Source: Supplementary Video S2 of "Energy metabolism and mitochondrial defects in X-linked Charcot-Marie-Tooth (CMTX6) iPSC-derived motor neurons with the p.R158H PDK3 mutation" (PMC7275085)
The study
The authors use human motor neurons differentiated from induced pluripotent stem cells (iPSCs) of a patient with CMTX6, an X-linked form of the inherited neuropathy Charcot-Marie-Tooth disease. The patient carries the p.R158H mutation in PDK3, a kinase that regulates the mitochondrial pyruvate dehydrogenase complex. The comparison line is an isogenic control in which the mutation was corrected by CRISPR/Cas9.

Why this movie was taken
It is the untreated patient-line recording in a set of live-imaging movies of organelles in axons; other movies show the isogenic control, patient neurons given a PDK inhibitor (DCA), and lysosomes. Motor neurons at day 32 of differentiation were stained with 200 nM MitoTracker Deep Red for 45 min, which labels mitochondria, shown here in white on black. Single panel, Leica SP8 confocal, 63X, 37 °C, one image every 2 s for about 5 min. The printed clock (minutes:seconds) runs from 00:00 to 04:58; the file may repeat images between time points. Scale bar 50 µm.

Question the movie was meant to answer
How do mitochondria in the axons of patient motor neurons behave over five minutes, which of them move, and how do they move?

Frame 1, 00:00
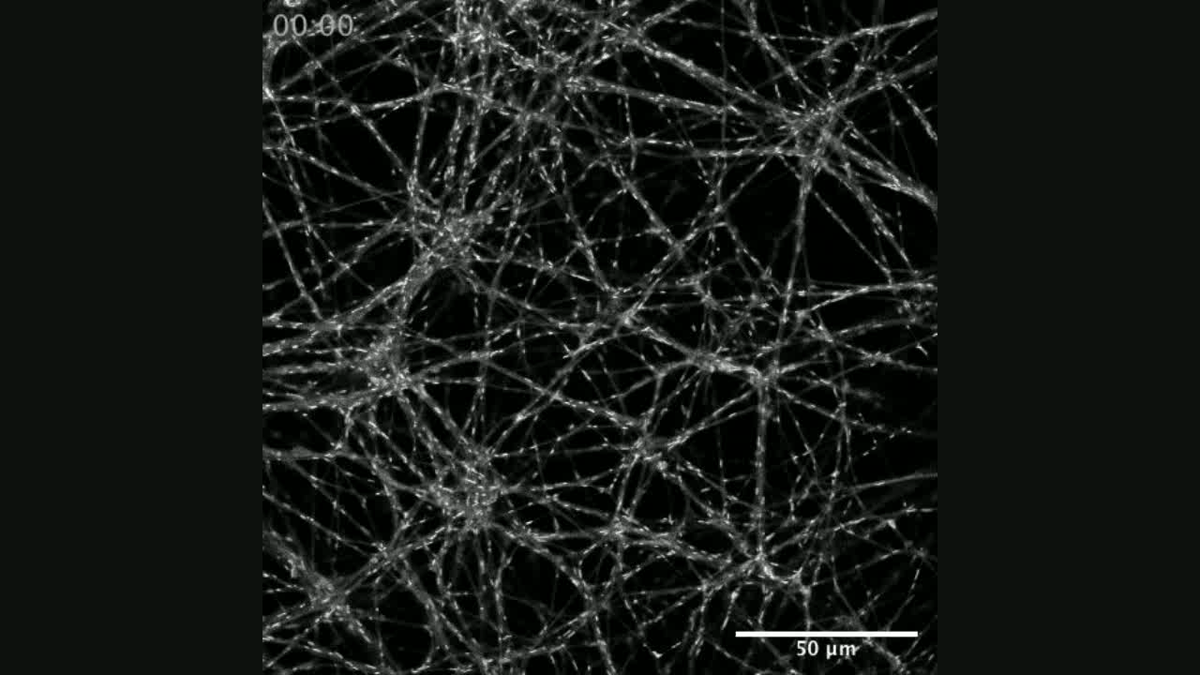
These patient motor neurons have spread a dense mesh of neurites, mostly axons, some single and many bundled into fascicles that cross or meet at knots. MitoTracker Deep Red enters mitochondria largely by their membrane potential, so each short bright rod or dot strung along an axon is a mitochondrion, or a few too close to separate, that was polarized enough to load dye. They are spaced along thin axons with dim gaps between them, and crowd where fascicles converge; those knots could hold overlapping axons, cell bodies or dendrites.

In neurons generally, kinesin-1, linked through Miro and TRAK (Milton), carries mitochondria outward along microtubules and dynein carries them back, while many stay docked, for instance by syntaphilin, to supply local ATP and buffer calcium. Motors themselves burn ATP. Other work shows the R158H mutation makes PDK3 overactive, so it phosphorylates and inhibits pyruvate dehydrogenase, limiting pyruvate entry into the TCA cycle. The movie asks whether transport suffers in such axons.

At time zero, the axons are well stocked with separate, mostly short mitochondria, so the mutation has not emptied them. One still cannot tell docked from moving organelles, nor, with no cell body identified, outward from return traffic.

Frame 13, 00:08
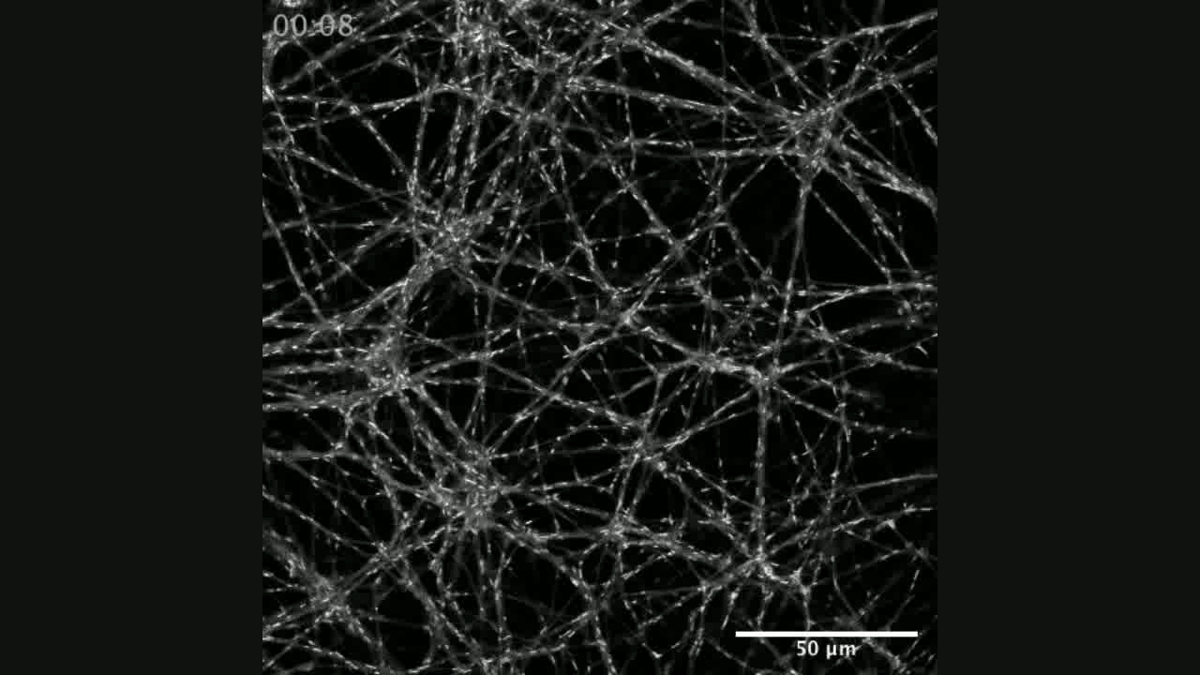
Most mitochondria in these axons hold their positions over the first eight seconds, but a few are already on directed runs. Along thin axons and around the knots the same rods and dots keep the same gaps, and the axons themselves barely shift. Against this parked majority, one mitochondrion on an axon leaving the mesh at its margin advances about 4 µm, near 0.5 µm per second. Another sets off along a thin axon, away from a neurite crossing that carries a compact bright cluster, and covers nearly 8 µm in six seconds, about 1.3 µm per second.

These speeds, and the steady progress along one line, are what microtubule motors produce and diffusion does not. With no cell body identified, either kinesin or dynein could be the motor. The stable majority is docked, probably by syntaphilin or other anchors to the cytoskeleton, or pausing between runs; eight seconds cannot separate the two.

A mostly stationary pool is also usual in healthy axons, so the stillness alone does not show a transport defect from PDK3 R158H.

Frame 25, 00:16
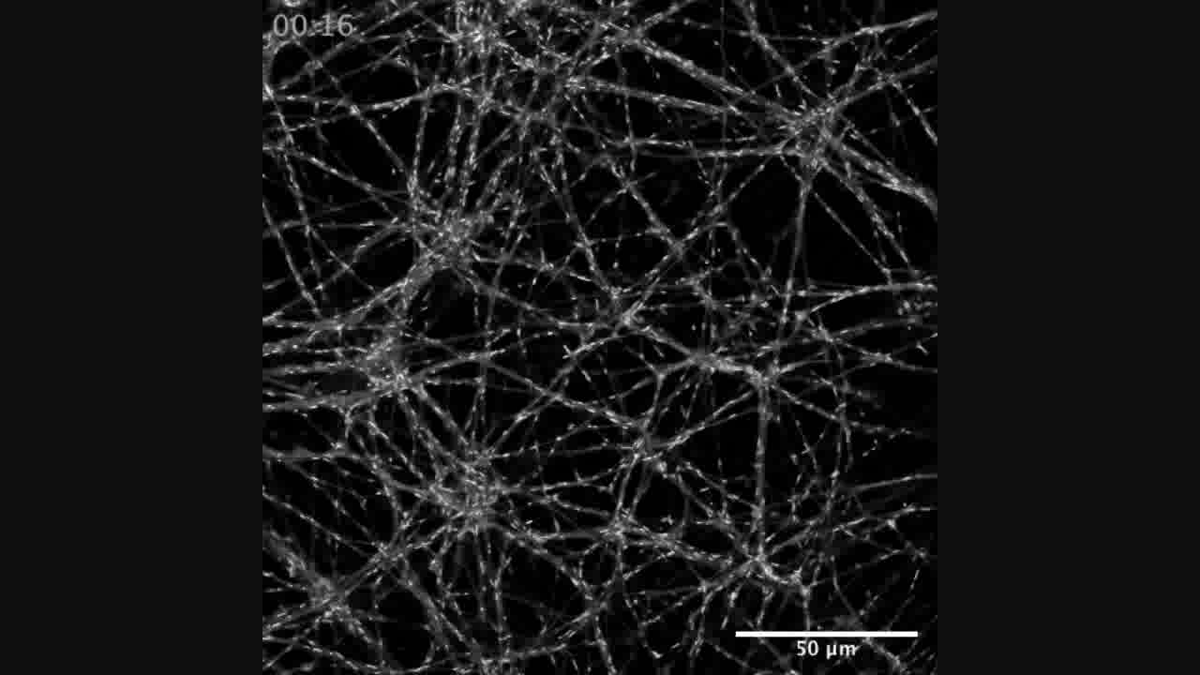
Most axonal mitochondria are still in place after sixteen seconds, while the runs already under way continue. The same rods and dots, with the same gaps, mark the thin axons between knots and the strands around them. The mitochondrion that left the crossing with the compact cluster keeps going the same way along its thin axon and covers another 10 µm in these eight seconds, holding about 1.3 µm per second. The one on the marginal axon moves about 3 µm more, unevenly, with steps of little progress between advances.

The fast one behaves as if its motors stay engaged throughout, whereas the slow one may be pausing briefly or be pulled by weakly engaged or opposed motors. The organelles that hold their place are not on continuous runs; they are probably anchored, though pauses of many seconds are common in other neurons.

The slightly dimmer signal at the end appears while the clock stays at 00:16, so it comes from the video file and does not indicate mitochondrial depolarization. MitoTracker Deep Red is also largely retained after loading, making its brightness a poor second-by-second readout of membrane potential or of PDK3's metabolic effect.

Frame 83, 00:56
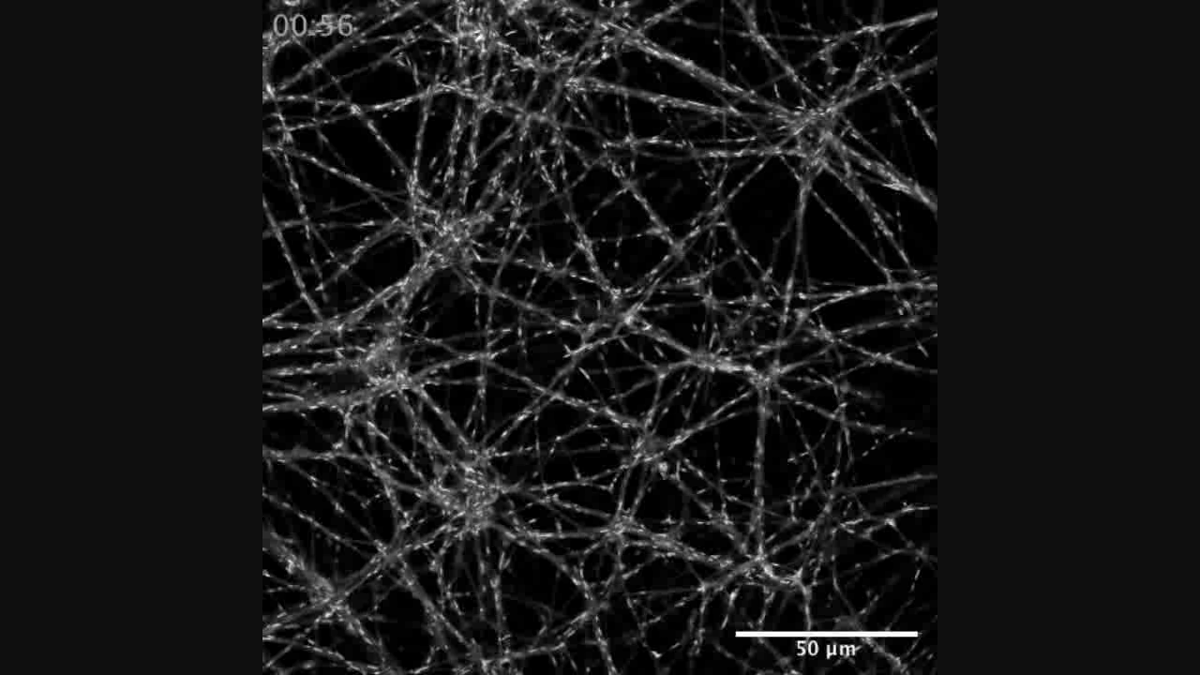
Individual mitochondria now make clear motor-driven runs through these patient axons, past many that stay parked. The plainest one enters an almost bare curved axon beside the compact cluster at about 00:18 and crosses it in one direction, covering about 17 µm by 00:36, close to 0.9 µm per second. On another thin axon, near a large knot, one mitochondrion creeps a few micrometres one way until 00:26, and another then passes in the opposite direction, about 20 µm by 00:44. From 00:44 a third travels along a long straight axon toward a knot, about 9 µm in 12 seconds.

The axons stay put, so the organelles are carried along them. Opposed traffic along one path suggests that both kinesin and dynein are working, because axonal microtubules mostly point one way; two adjacent axons could give the same picture.

In the middle of the mesh, two mitochondria form a small fork at a branch. From 00:24 to about 00:36 bright signal on the parent neurite joins them into a hook, but both arms stay in place. Motors can evidently move some mitochondria despite PDK3 R158H; whether fewer move needs the isogenic control.

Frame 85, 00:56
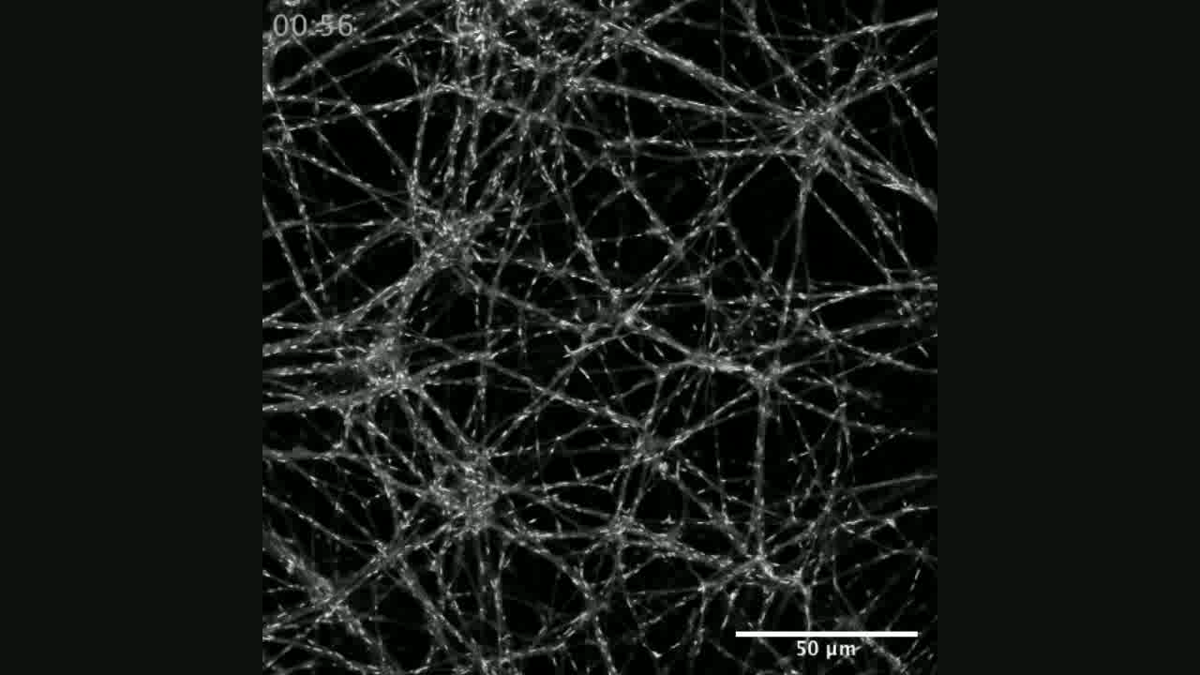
The mitochondria in these axons show no change here, because the clock stays at 00:56 and the file is repeating the same moment. The same rods, dots and gaps lie along the thin axons and around the knots. The faint overall shift in tone and the small differences in spot sharpness come from the video file, so they report neither movement nor a change in membrane potential.

The repeat does show how much a mitochondrion can seem to change when no time has passed: its brightness and outline vary slightly, but it keeps its place on the axon. The rearranged rods and gaps on thin axons between 00:16 and 00:56 are a larger change than this, which supports the reading that some organelles were really transported. It adds nothing about their speed, direction or pausing, or about any effect of PDK3 R158H.

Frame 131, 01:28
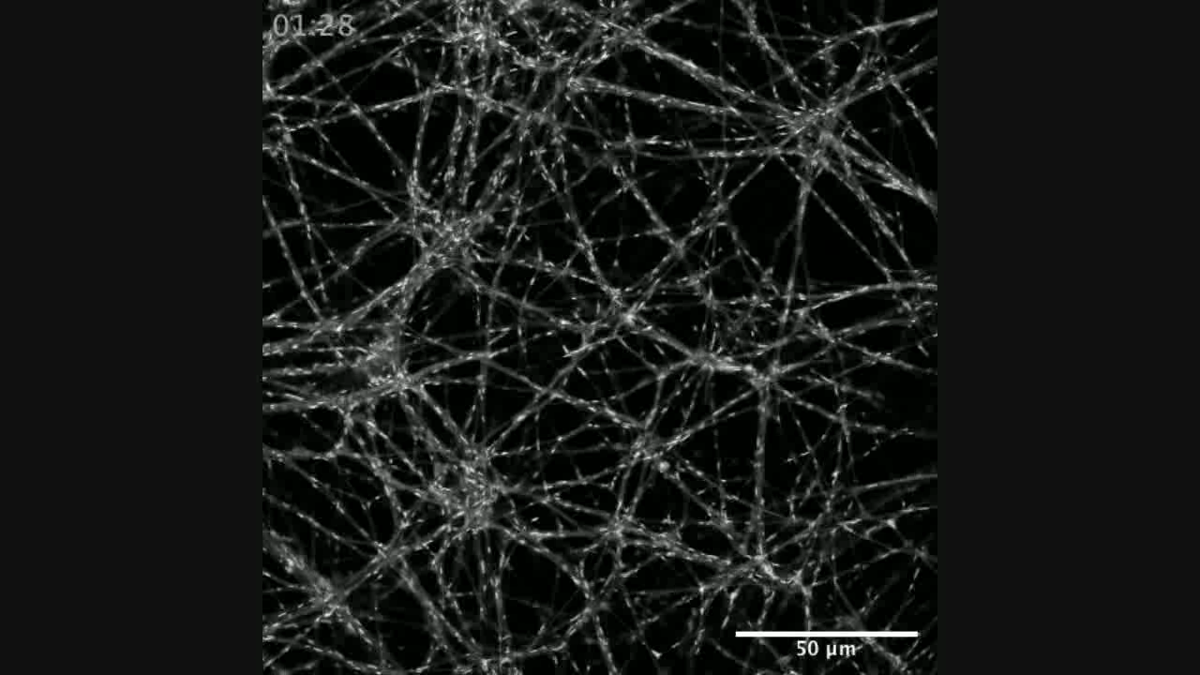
Motor-driven mitochondria keep travelling along several thin axons of these patient neurons, while the axonal scaffold stays fixed. The one moving toward a knot on the long straight axon continues steadily and covers another 15 µm by 01:20, at about 0.6 µm per second. From 01:16 a faster one runs about 15 µm toward the bright crossing near the centre of the mesh, at roughly 1.1 µm per second. On the marginal axon a further mitochondrion starts in the same direction as the one that ran there in the first seconds, goes about 3 µm, then halts near 01:22.

The runs therefore differ in speed and in how often they pause, as expected when motor number, cargo size and local obstacles vary. The halt could be a brief detachment of the motors or a local calcium signal acting through Miro; the movie does not report which.

Traffic looks thin beside the many stationary rods. No thin axon visibly empties, no knot gains an obvious pile-up, and the organelles stay short and separate. Balanced stocking over half a minute says little about slower losses caused by PDK3 R158H.

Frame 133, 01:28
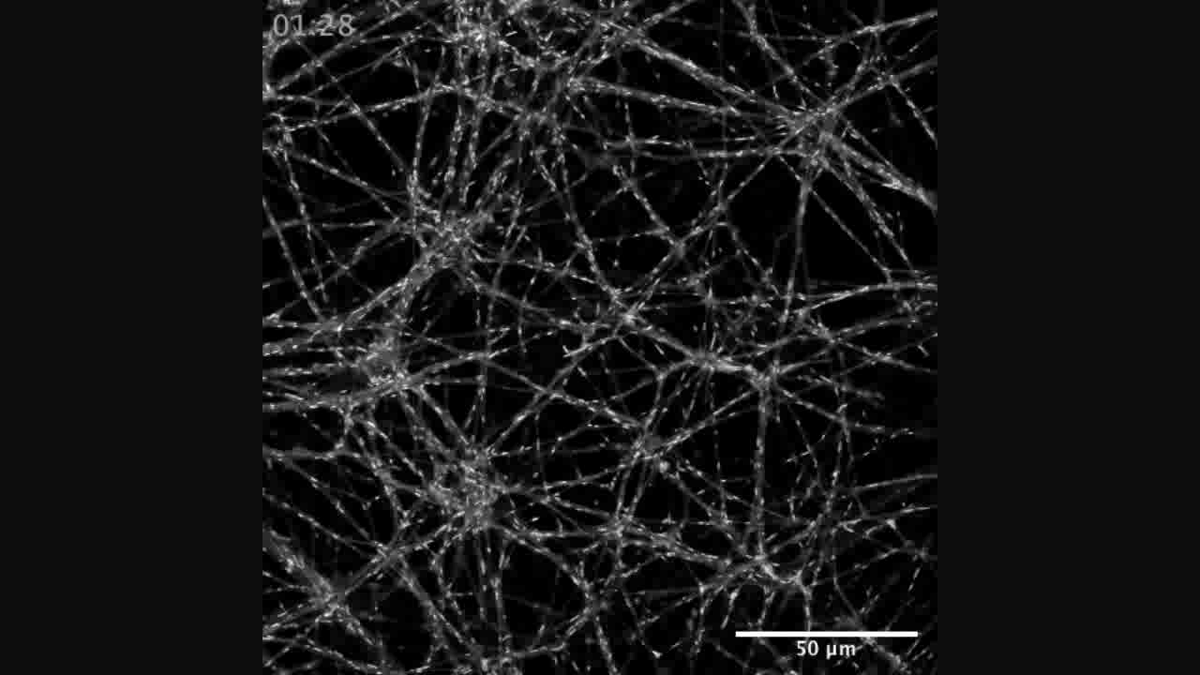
The mitochondria in these axons show no new movement, because the clock is still at 01:28 and the file is repeating that moment. The same rods and gaps line the thin axons in both copies, and the knots stay equally crowded. The slightly darker background and blockier faint haze come from video compression, so they indicate neither dye loss nor depolarization.

The repeat helps to show which details can be trusted. The bright rods keep their places, including a small forked pair at the tip of a short neurite in the middle of the mesh, so that fork is a real arrangement of mitochondria or crossing branches. The weakest spots and the dim signal between rods vary without any time passing, so a faint mitochondrion that seems to appear or vanish should not be counted as transport, fission or fusion. The effect of PDK3 R158H on motility remains open.

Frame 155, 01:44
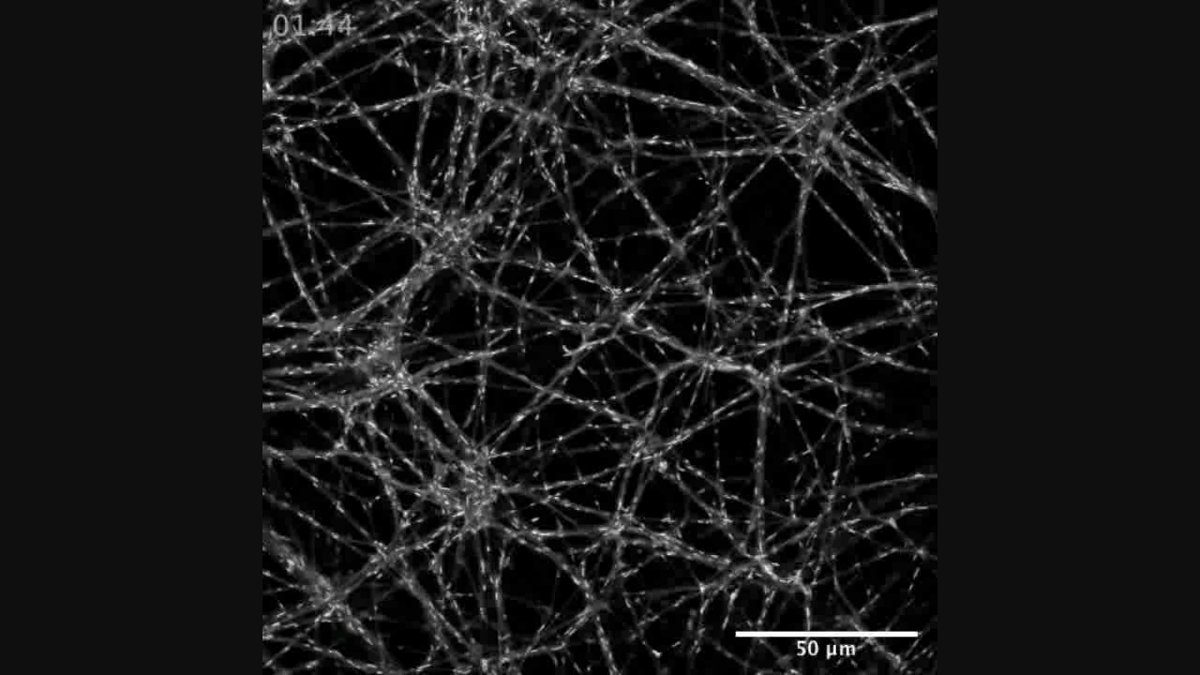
Most axonal mitochondria in these patient neurons stay put over these 16 seconds, while a few run clearly along thin axons. On the marginal axon, the mitochondrion that had halted restarts at about 01:30 in its original direction and covers some 13 µm by 01:44, near 0.9 µm per second. A stop of several seconds followed by resumption shows a pause rather than docking. Another mitochondrion travels about 10 µm along a thin axon that crosses the packed fascicle right of the centre, passes through that crowded place and comes out on the far side at about 0.6 µm per second, so the crossing does not trap it.

The small forked pair in the middle of the mesh keeps both arms and its site, as it has since the start, so those two are probably anchored. The bright rods around the knots also remain largely recognisable.

Syntaphilin or actin anchoring, or motors disengaged by Miro in response to calcium, could hold the stationary ones. Reduced ATP supply from PDK3 R158H could also slow motors, but this movie alone cannot distinguish these causes.

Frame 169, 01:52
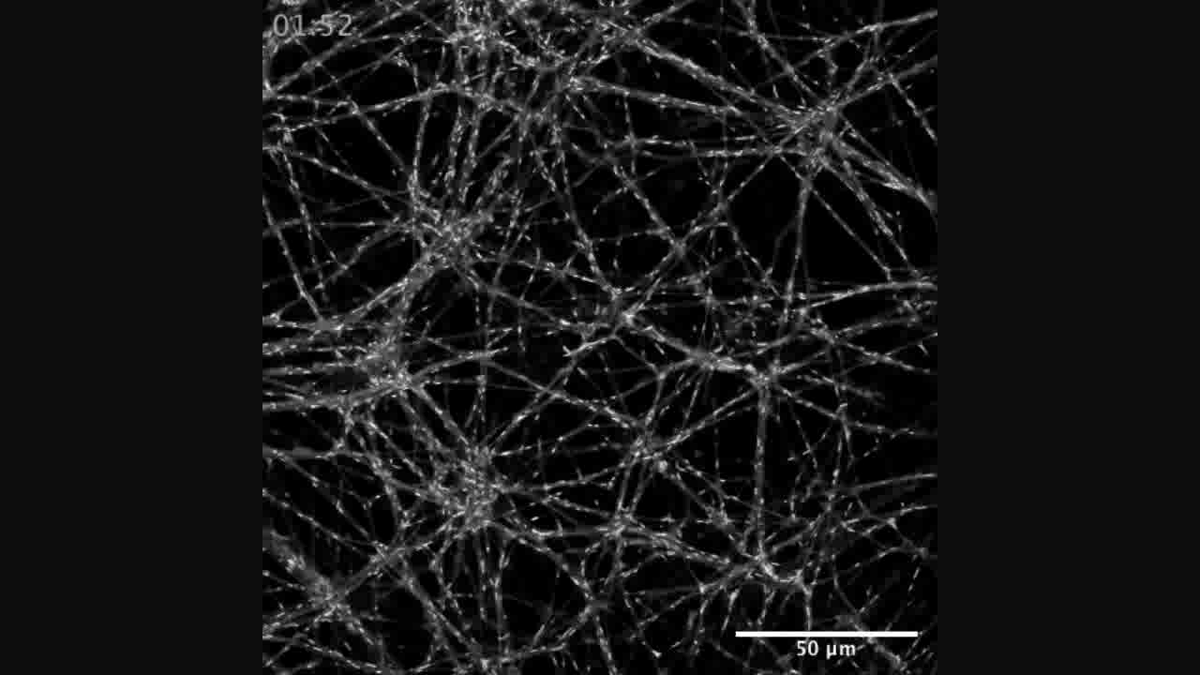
Most mitochondria in these patient axons remain parked over these eight seconds, and one moving mitochondrion comes to rest. The one that passed through the packed fascicle right of the centre goes about 4 µm further along its thin axon, then stops at about 01:50. The forked pair still holds its site with both arms, and the compact bright cluster, beside a neurite crossing below the fork, also stays where it has been since the start. The darker, blockier haze at 01:52 appears without the clock advancing, so it is not loss of membrane potential.

A mitochondrion can thus change from moving to stationary within a few seconds, so the two pools exchange members. Whether this one has docked or only paused cannot be told yet.

In other neurons, vesicles carry glycolytic enzymes that make ATP for their own motors (PMC5078996); moving mitochondria probably draw on the ATP they make themselves. Restricted pyruvate entry from overactive PDK3 could therefore affect mitochondrial transport in particular, but other fuels may compensate.

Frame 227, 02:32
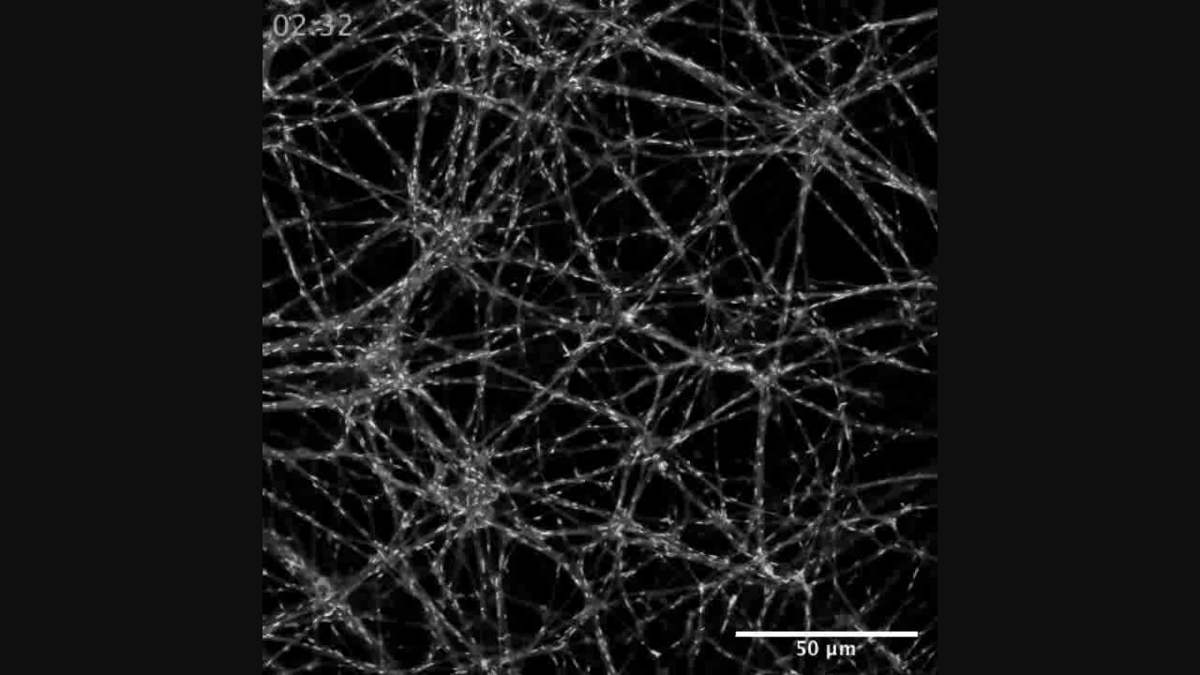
Mitochondria in these patient axons remain mostly docked, but this interval holds several long runs. At the place on the thin axon where a mitochondrion stopped about ten seconds earlier, one sets off near 02:00 back along the path, through the packed fascicle and out on the other side, about 23 µm by 02:30 at 0.8 µm per second. It may be the same organelle reversing, which would mean a switch between kinesin and dynein, or a neighbour leaving as others stay. Beside a large knot another runs about 20 µm from 02:16 to 02:34 at roughly 1 µm per second, the same way as the faster run seen there in the first minute. On a thin axon at the edge of the mesh, a further one pauses for several seconds, then moves on.

The forked pair in the middle keeps both arms, although the lower arm looks shorter from about 02:20. A small turn or a slight change of focus would explain that, so its members have not left. The compact cluster stays put, as expected of firmly held mitochondria, perhaps in a swelling. Stocking stays even, so transport shows no visible progressive failure.

